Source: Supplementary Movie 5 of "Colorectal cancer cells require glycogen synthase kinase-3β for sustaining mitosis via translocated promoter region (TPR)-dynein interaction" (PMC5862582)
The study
The authors work with human colorectal cancer cell lines and ask whether the kinase GSK3β has a role in cell division, and whether it is linked to TPR, a nuclear pore component, and to the motor protein dynein. They block GSK3β with two small-molecule inhibitors (AR-A014418, SB-216763) or with siRNA.

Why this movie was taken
It is the mock-treated control for a set of movies of the same line under GSK3β inhibition or siRNA. Live SW480 colon cancer cells stably expressing GFP-TPR (green, reports where TPR is) were filmed on a laser-scanning confocal microscope with a 60x objective. There is one panel and one colour. The legend gives "time interval, 16 hr; display rate, 1 frame/3 min", probably 16 h of filming with an image every 3 min, but the frame count does not clearly match this. Some frames are repeats. No clock or scale bar is visible in the frames supplied.

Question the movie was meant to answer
Where is the GFP-TPR signal in control cells, and does its distribution, or the cells themselves, change over time?

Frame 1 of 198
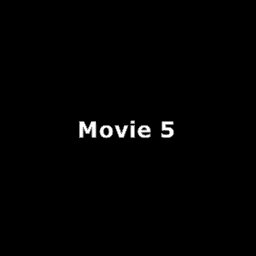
SW480 cells are an epithelial-like colon cancer line with mutant APC, and here they carry a GFP-tagged copy of TPR. From other work, TPR is a large coiled-coil protein that builds the filaments of the nuclear basket, on the inner face of each nuclear pore, where it helps organise export and nearby chromatin. In an interphase cell GFP-TPR should therefore trace the nuclear rim, with some excess probably in the nucleoplasm. When the pores come apart at mitotic entry, TPR is released; other studies place part of it with the checkpoint proteins Mad1 and Mad2 and with dynein, the minus-end-directed microtubule motor. After anaphase it should return to the reforming envelopes of the two daughters.

GSK3β is a kinase that affects microtubule behaviour and spindle function, so blocking it could disturb where TPR goes or how dynein handles it. These mock-treated cells supply the baseline: whether the tagged protein stays at the envelope over hours, and whether cells carrying it stay healthy and divide.

The cells' present state cannot be judged, because this frame is only the "Movie 5" title card. Rim labelling, mitosis and cell health all remain expectations until cells appear.

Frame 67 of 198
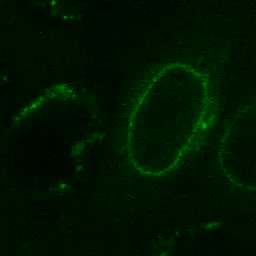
The central SW480 cell is in interphase with an intact nuclear envelope, because GFP-TPR draws a closed, thin rim around an oval nucleus. A neighbour cut by the field edge shows a fainter rim of the same kind. TPR is probably held there by its binding to the pore scaffold, with single pores too closely packed to resolve. The nuclear interior is about as dim as the surroundings, so the nucleoplasmic excess I expected is little or absent here.

Some signal lies outside the rim: a haze with one brighter spot hugs one flank of the central nucleus, where the envelope is slightly flattened. This could be TPR near the centrosome or Golgi, where dynein gathers cargo, or cytoplasmic pore-protein assemblies, or autofluorescent lysosomes; one channel cannot decide. The cell on the other side shows only broken patches around a dark area, perhaps perinuclear material or an envelope cut off-plane, and not evidence of mitosis. With only a title card before, this is a starting state, not a change.

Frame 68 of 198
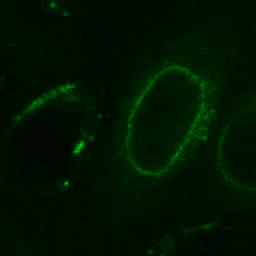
The envelope-bound TPR holds steady while the signal outside it rearranges, which suggests two pools with different mobility. The central nucleus keeps its closed rim and dim interior, and the neighbour at the field edge keeps its rim too, so both cells remain in interphase. From other work, Nup153 anchors TPR to the pore, and pores move little within the envelope, held by the lamina.

Along the flattened flank, the single bright spot and haze have given way to several small puncta, some standing off the envelope. A cluster of particles fits lysosomes, vesicles or cytoplasmic pore-protein assemblies better than one centrosome, although a pericentrosomal cluster remains possible. Motor transport could be moving them, but two frames give no tracks, and a small focus shift could also bring different particles into view.

The patches around the other cell's dark area also change shape, one becoming compact and brighter. That leans toward mobile perinuclear material rather than an off-plane envelope. No cell shows mitotic entry.

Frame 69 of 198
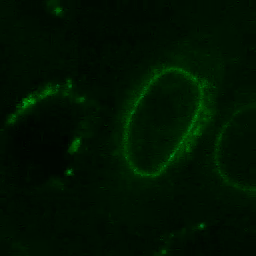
The envelope pool of TPR again stays put while the material outside it regroups, which strengthens the two-pool reading. The central nucleus keeps a thin, closed rim and dim interior, and tilts only slightly. The neighbour's rim is also intact, so both cells remain in interphase. Part of their small displacement is shared and may be stage drift.

Along the flattened flank, the separate puncta have merged into a looser band lying closer to the envelope and further along it. Such reshuffling suits vesicles or lysosomes moving on microtubules better than a fixed structure, though focus could contribute.

Around the other cell's dark area, the arc has split, with small particles near its end, while the compact patch stays in place but dims. Since no thin rim has appeared there in three frames, the dark area is probably a nucleus with little or no GFP-TPR, bordered by perinuclear granules, possibly autofluorescent. If so, these patches do not report TPR.

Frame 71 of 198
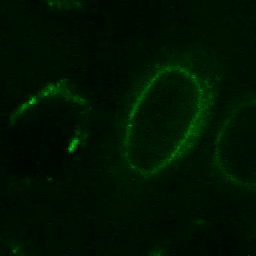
The central SW480 cell still holds TPR in a closed rim around a dim interior, so its envelope remains intact and it stays in interphase, as does the neighbour with the fainter rim. One end of the central nucleus narrows slightly, perhaps from cytoskeletal forces on a pliable envelope or from a shift in the optical section.

Outside the envelope, the signal along the flattened flank loses its separate clumps and becomes a smoother band against the rim. This weakens my preference for discrete vesicles or lysosomes: many small particles blurring together, diffuse cytoplasmic GFP-TPR, or a sloping envelope cut obliquely could also contribute, although the puncta seen earlier off the rim argue against slope alone.

In the other cell, the particles at the end of the arc join it as a continuous curved limb, while the compact patch keeps its place and only fluctuates in brightness. Perinuclear material there thus includes both mobile and confined parts, and whether either contains TPR remains open.

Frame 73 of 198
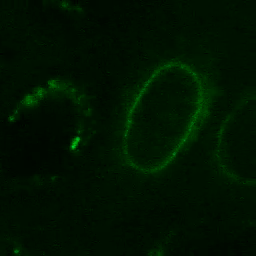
The central SW480 cell keeps its TPR on an intact envelope while the material outside it thins. The closed rim and dim interior persist, and the neighbour's fainter rim remains, so neither cell is entering mitosis. The nucleus's narrowed end has rounded again, so that narrowing was transient, either a brief elastic deformation or a focus change, and not lasting remodelling.

The band along the flattened flank shrinks over two steps to a small haze near one end, leaving a sharp rim behind. This favours separate cytoplasmic material beside the envelope over a sloping envelope, although a focus shift could still contribute. Dispersal or movement out of the optical plane would look the same.

In the other cell, the arc breaks into clumps, and faint particles now trail around the dark area toward the compact patch, which stays put. That suits granules moving around a nucleus-sized obstacle, probably an unlabelled nucleus, with the patch somehow confined; a large vacuole is also possible.

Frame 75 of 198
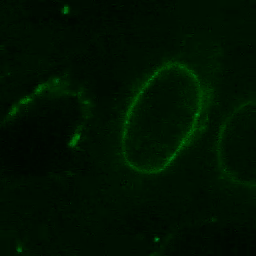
The central SW480 cell keeps TPR on a closed envelope around a dim interior, and the neighbour's fainter rim persists, so neither cell shows mitotic breakdown. The material beside the flattened flank is sparser but not gone: it is now a patchy haze, part of it separated from the rim by a thin dark gap, and it goes on dimming faster than the rim itself. Loss of rim brightness through bleaching would therefore not explain it alone; dispersal or movement out of the optical plane would. The gap also supports cytoplasmic material next to the nucleus over an obliquely cut envelope, though its identity stays open.

In the other cell, the arc's clumps spread into a beaded row reaching further along the border of the dark area, while the compact patch stays confined. Single particles also come and go in regions with no visible rim. Such granules therefore do not seem to depend on a labelled envelope, which fits autofluorescent lysosomes, but cytoplasmic GFP-TPR is not excluded.

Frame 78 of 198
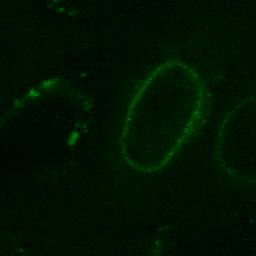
The central SW480 cell remains in interphase with TPR held at the pores: its rim stays closed around a dim interior, and the neighbour's fainter envelope is unchanged. The material along the flattened flank persists and ends as a granular patch against the middle of that flank. It therefore keeps returning to one side of the nucleus, which suits a perinuclear organelle zone around the centrosome or Golgi, though nothing here marks either.

In the other cell, the granules briefly line up as a thin beaded curve over the top of the dark area, then gather into a few clumps on one limb while the other fades to haze. A faint TPR-bearing envelope beneath them is possible, so "unlabelled nucleus" should stay provisional, but the line does not last as the central rim does. The compact patch stays confined, and small particles appear beside it and remain nearby, perhaps granules docking or sharing a crowded pocket. No cell shows mitotic entry.

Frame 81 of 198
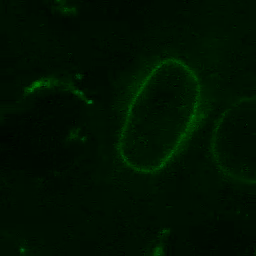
The granule cluster at the side of the other cell's dark area is loosening, so this material is less firmly confined than I thought. Over three steps the compact patch dims and broadens into a loose group, then a faint haze with one small particle beside it. The arc nearby stays bright, which argues against bleaching or a whole-field focus change, although the cluster alone could be sinking out of the optical plane. If it is dispersing, granules that were held together, perhaps by docking or crowding, are separating.

Meanwhile the arc's granules draw in from its far end and gather near the top, and the faded limb rebuilds as a thin strand tipped by a bright particle. That suits material moving along the border of a nucleus-sized body, but there are no single-particle tracks to show motor transport.

The central cell's TPR rim stays closed, with its flank haze persisting as a smoother band, and the neighbour's envelope also holds. Both remain in interphase.

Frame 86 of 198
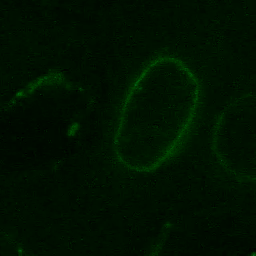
The central SW480 nucleus, still in interphase behind a closed TPR rim, now shows a small TPR-like spot just inside the envelope, on the side away from the haze. It is faint at first, persists over three frames, and ends as a short spur touching the rim. A shallow infolding of the envelope carrying pores would look like this. A small intranuclear TPR focus is also possible, since excess TPR can gather inside nuclei in other cells, and so is a slightly tilted optical section. The flank haze thins, then returns as a smooth band further along the rim.

In the other cell, the loosened granule cluster becomes a compact, rod-like patch again at nearly the same site, so lasting dispersal was the wrong reading; reversible clustering or movement through the focal plane fits better. The arc's granules spread back down one limb in a beaded row while the opposite strand shrinks to a particle, so this perinuclear material keeps redistributing without any sign of mitosis.

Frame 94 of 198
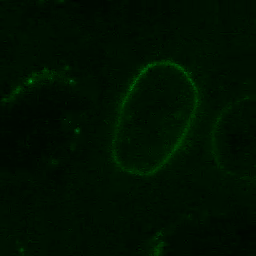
The compact granule patch in the other cell breaks up quickly after holding together. It keeps its rod shape for several frames, small particles appear just beside it, and then the rod is gone, leaving one bright particle slightly off the old site with faint haze around it. The arc stays bright throughout, so bleaching or a whole-field focus change is unlikely, but the rod could still have left the optical plane. As this is the second such loss, an assembly that repeatedly gathers and separates seems more likely than a fixed organelle. Granules along the arc also keep regrouping, and a cell at the lower field edge has similar shifting clumps without a clear rim.

In the central cell, TPR stays on a closed, smoother rim. The inner spur fades over these frames, so it was not a lasting infolding; a transient fold, a mobile focus or a tilted section remain possible. The flank haze thins again, as before. The neighbour's envelope also holds, and neither cell enters mitosis.

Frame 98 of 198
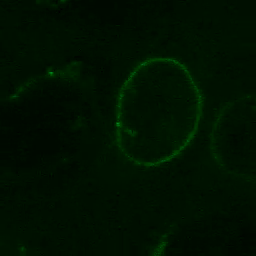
The central nucleus probably carries a narrow infolding of its envelope, a tunnel or groove lined with TPR-bearing pores. Two faint foci appear inside the rim, then the lower one is succeeded by a short rod running inward from the envelope. The rod ends with a dim gap at its base and a bright spot on the rim beside it, as expected if a bent fold crosses the optical section. Because it lies on the same side as the earlier spur, a lasting fold may simply drift through focus. An intranuclear TPR assembly remains possible.

The nucleus also rounds up: its long axis shortens by about a tenth while its width grows by more than a tenth, and the rim becomes crisper. The haze that lay along one flank has faded until that side looks like the other, so the perinuclear material has dispersed or left the plane. Relaxation, rotation or a different optical level could explain the rounding. So could prophase, when dynein can indent the envelope in other cells; a closed rim persists through prophase and cannot decide.

In the other cell, the bright particle left by the rod-like patch disappears, while the arc's granules keep regrouping.

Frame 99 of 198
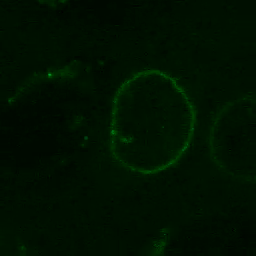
The central nucleus shifts as a unit within the cell layer and carries its inner TPR rod along. Its rim moves toward the other cell's granule cluster and the lower field edge, while the neighbour's envelope and the arc stay nearly in place, so this is real movement of the nucleus or whole cell, not stage drift. The rod and the bright rim spot keep almost the same spacing as they travel, so both belong to the nucleus. That supports a TPR-lined infolding or an anchored intranuclear assembly over a freely drifting focus, although a dim gap still separates rod from rim.

The nucleus also shortens again, and a small kink appears on its far upper side. Dynein or actomyosin forces could be pushing it, but crawling of the cell or a focus change is possible. TPR stays on a closed rim, so the cell remains in interphase.

In the other cell, two small particles appear near the lost rod-like patch, which again suits granules returning there.

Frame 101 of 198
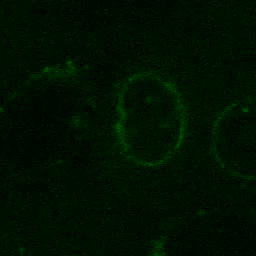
The central SW480 nucleus contracts and starts to indent while TPR still closes its rim, which fits late prophase, though not proof of it. In the first step the nucleus slips part of the way back from its displacement, and the inner rod tilts and brightens at its inner end, with the rim spot still beside it. In the next step the rod is gone, and the envelope bends inward just beside the rim spot's position, as a groove would when cut at another depth. That favours an infolding over a free intranuclear focus. Two faint foci deeper inside could be other folds in cross-section or small TPR assemblies.

The outlined area drops by about a quarter in that single step. Other cells barely move and the neighbour's rim keeps its brightness, so a whole-field focus jump is unlikely; a nucleus rounding or sinking within its own cell, pulled by its cytoskeleton, could present a smaller section. The coarser grain of the image is a recurring compression effect and says nothing about focus. In other cells, dynein pulls such indentations near the centrosomes before breakdown, but nothing here marks dynein or centrosomes.

A spot lies inside the neighbour's rim too, so such internal TPR features may not be unique to the central cell.

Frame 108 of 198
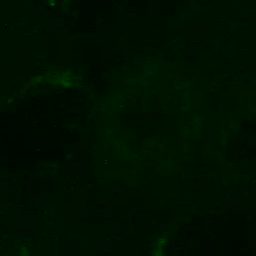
The central SW480 cell has very probably entered mitosis: its nuclear envelope breaks down and TPR is released from the pores. The flank notch first deepens into a sharp inward fold while the rim turns patchy, and haze already spreads outside it in that same step. The rim then fades to remnants and within a few frames becomes haze spread well beyond the old nucleus. In other cells, a dynein-driven, microtubule-dependent mechanism tears the envelope apart while phosphorylation disassembles its core components [PMC5974750]; that probably applies here. The neighbour's rim stays sharp while the central one disappears, which argues against focus or bleaching.

The dim patch within the haze may be chromosomes excluding TPR, but nothing marks DNA, and no spindle or kinetochore foci stand out. The neighbour's rim later shifts outward and fades, perhaps displaced by a rounding mitotic cell or lost from focus. The other cell's arc persists, as expected for material independent of this event.

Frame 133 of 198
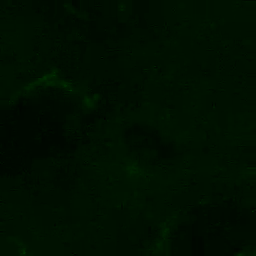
The central SW480 cell remains in mitosis with its TPR dispersed, and its chromosomes are probably gathering into a plate. No rim reforms. A compact dark body is already clear in the middle of the haze early in the interval; it blurs for a few frames, then returns as a longer, slanted band that is sharpest over the last several images. Condensed chromatin leaves little room for soluble protein, so this dark band fits chromosomes being aligned by spindle microtubules, although DNA is unmarked.

A brighter spot appears to one side of the band, roughly on its normal, and persists through the final third of the interval at about two to four times the excess seen on the opposite side. That is where a spindle pole could lie, so dynein might be gathering TPR there. Displaced perinuclear granules are an alternative, and in human cells Tpr has been reported undetectable on spindle microtubules and kinetochores [PMC4695854]. Without a matching spot opposite, which may lie out of plane, neither can be chosen. I see no kinetochore-like foci and no band splitting, so anaphase is not shown.

The other cell's arc keeps regrouping and a new clump forms beyond its end, facing the mitotic cell, so this material remains mobile. The neighbour's rim does not return, which could reflect displacement or focus.

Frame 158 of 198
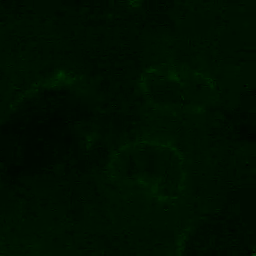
The central SW480 cell very probably separates its chromosomes, and TPR returns to the envelopes of two daughter nuclei. The dark chromosome band first holds its place while the bright spot beside it fades. It then breaks up and within a frame or two is replaced by a band displaced toward the lower field edge, as expected of one chromosome set moving poleward in anaphase. The sister set is not visible at first and was probably out of the plane, but several frames later a second, fainter dark patch stands on the opposite side of the old plate. The two are by then well over half an interphase nucleus length apart, each in its own haze.

A faint TPR rim appears first on the sister-facing side of the lower set, closes around it and sharpens, while a patchier rim emerges a few frames later around the upper dark patch. The lower rim encloses an area much larger than the band, so the nucleus has already expanded. In HeLa cells leaving mitosis, the pore's inner core assembles first and filament proteins such as Tpr follow later [PMC9849139], which would fit a rim seen only well after separation.

Both nuclei are indented on the side away from their sister, probably where chromosomes curved around a spindle pole. The upper one's broken outline could also reflect lobing, incomplete recruitment or its optical level. Without a membrane marker, cytokinesis is unproven.

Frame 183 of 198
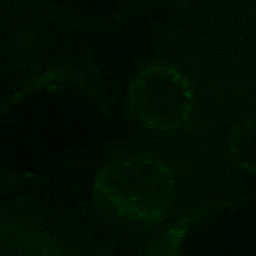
The two daughter nuclei complete their return to interphase: TPR fills in around both envelopes, and the folded nuclei round up. The upper daughter's broken, lobed outline first becomes a nearly continuous rim with an indented pole side, then an almost circular one. The lower one keeps its deep indentation while its rim sharpens, then loses it at about the same stage. Neither nucleus gains area in this section, and the upper one even presents a smaller outline once round. The rounding therefore looks like unfolding, probably as chromatin decondenses and the lamina assembles, or like the nucleus turning in the plane; swelling by nuclear import is not shown here.

As the lower nucleus's indentation fills, a bright haze gathers there and stays along that side, as expected of a centrosome or Golgi zone, though it could be unincorporated TPR or autofluorescent granules. The parent nucleus had similar one-sided haze. The lower rim later blurs while the upper stays beaded but clear, so a local focus difference is likelier than TPR loss.

A separate partial rim appears late at the field edge, probably the returning neighbour, which strengthens the reading of the central pair as sisters. They remain apart, but cytokinesis is still unmarked.

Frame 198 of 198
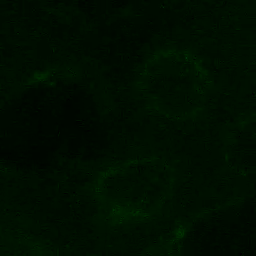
The daughter nuclei settle into separate interphase territories, with TPR kept at both envelopes. The upper nucleus moves away from its sister by about a third of its diameter, mostly in the middle of the interval, while the lower nucleus and the other cell's arc hardly move. That rules out simple stage drift and suits a daughter cell respreading or crawling, though motors moving the nucleus within its cell would look similar.

The lower nucleus's pole-facing side is flattened again, with haze outside the rim. The indentation I thought had filled may therefore have been partly hidden by haze or focal level, and the haze itself is better read as perinuclear cytoplasmic material. Its identity remains open.

Both rims and the neighbour's end fainter and broader. Focus, bleaching or dilution of GFP-TPR could contribute, so I do not infer release from pores.

Overall, this control cell very probably moved TPR from envelope to mitotic cytoplasm and back to two envelopes. No kinetochore enrichment was seen, and the only hint of a spindle-pole pool was a one-sided spot beside the metaphase plate. Without DNA or membrane markers, accurate segregation and abscission remain untested.

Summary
TPR lines the inner face of nuclear pores, so GFP-TPR follows the making and breaking of the nuclear envelope. In the central SW480 cell it marks a closed interphase rim from frame 67, with a dim interior and a shifting haze along one flank that fades away by about frame 96. A spur and then a rod appear inside the rim (84–100) while the nucleus rounds up, followed by contraction and a notch in the envelope (101). From 102 the rim folds and breaks, and by 107–108 it has dispersed into cytoplasmic haze, very probably mitotic envelope breakdown. A dark body, probably chromosomes, is clear by about 110 and becomes a slanted plate by 124–138. It splits at about 139–140, and the second set comes into view at 148–149. TPR rims begin to form at about 149 and enclose both sets by about 156. In HeLa cells Tpr also joins post-mitotic pores after their inner core [PMC9849139]. The daughter nuclei round up by about 170, without measurable growth, and lie further apart, with fainter rims, at 198. The first 66 frames are the title card and the 132 images that follow are all different. At 3 min per image they would cover 6.6 h, not 16 h; on that spacing breakdown to anaphase would take about 2 h, but no clock confirms it.

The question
The movie answers this partly. In control interphase cells GFP-TPR is mainly at the nuclear envelope, clearest in frames 67–100. Its distribution changes once: from rim to dispersed haze (101–108), through mitosis without a rim (to about 149), then to two daughter envelopes (156–198). The central cell very probably divides, so mock treatment and the tag did not block division here. In contrast, the siRNA movie and one of the inhibitor movies (AR-A014418) open on a cell with several TPR-ringed nuclear compartments, although such cells may have been chosen for filming. No kinetochore enrichment was visible; a one-sided spot beside the plate (126–137) is the only possible spindle-pole pool. DNA, dynein and the plasma membrane are unmarked, so segregation, cytokinesis and any dynein link are untested. One division in one optical plane is also a thin baseline. The parent rim loses about a third of its brightness before mitosis, so bleaching probably contributes to the faint late rims, along with focus or dilution.

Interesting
1. TPR-lined structures inside the rim preceded envelope breakdown (84–101), and the final notch deepened into a fold as the rim broke (102). They could be infoldings, perhaps deepened by dynein in prophase, or intranuclear TPR foci. I am moderately confident in folding, less in its cause. Z-stacks with lamin and centrosome markers, with and without dynein inhibition, would test this.

2. A bright spot lay on one side of the metaphase plate, roughly on its normal, for about ten frames and faded just before the chromosomes separated (126–138). It could be TPR carried to a spindle pole by dynein, or displaced granules; in human cells Tpr has been reported undetectable on spindle microtubules and kinetochores [PMC4695854]. The spot is clear, its identity uncertain. Pericentrin and dynein markers, a TPR antibody and unlabelled parental cells would decide.

3. Both daughter nuclei were indented on the side away from their sister (155–166), and haze then gathered on that side of the lower one (166–198). Chromosomes may have set around a spindle pole, leaving a centrosome or Golgi zone. The early indentations are fairly clear, their cause only probable. Tubulin, pericentrin, Golgi and DNA markers in 3D would test it. Granules around a dark, nucleus-sized area in the other cell also gathered and scattered throughout, and could be autofluorescent lysosomes.

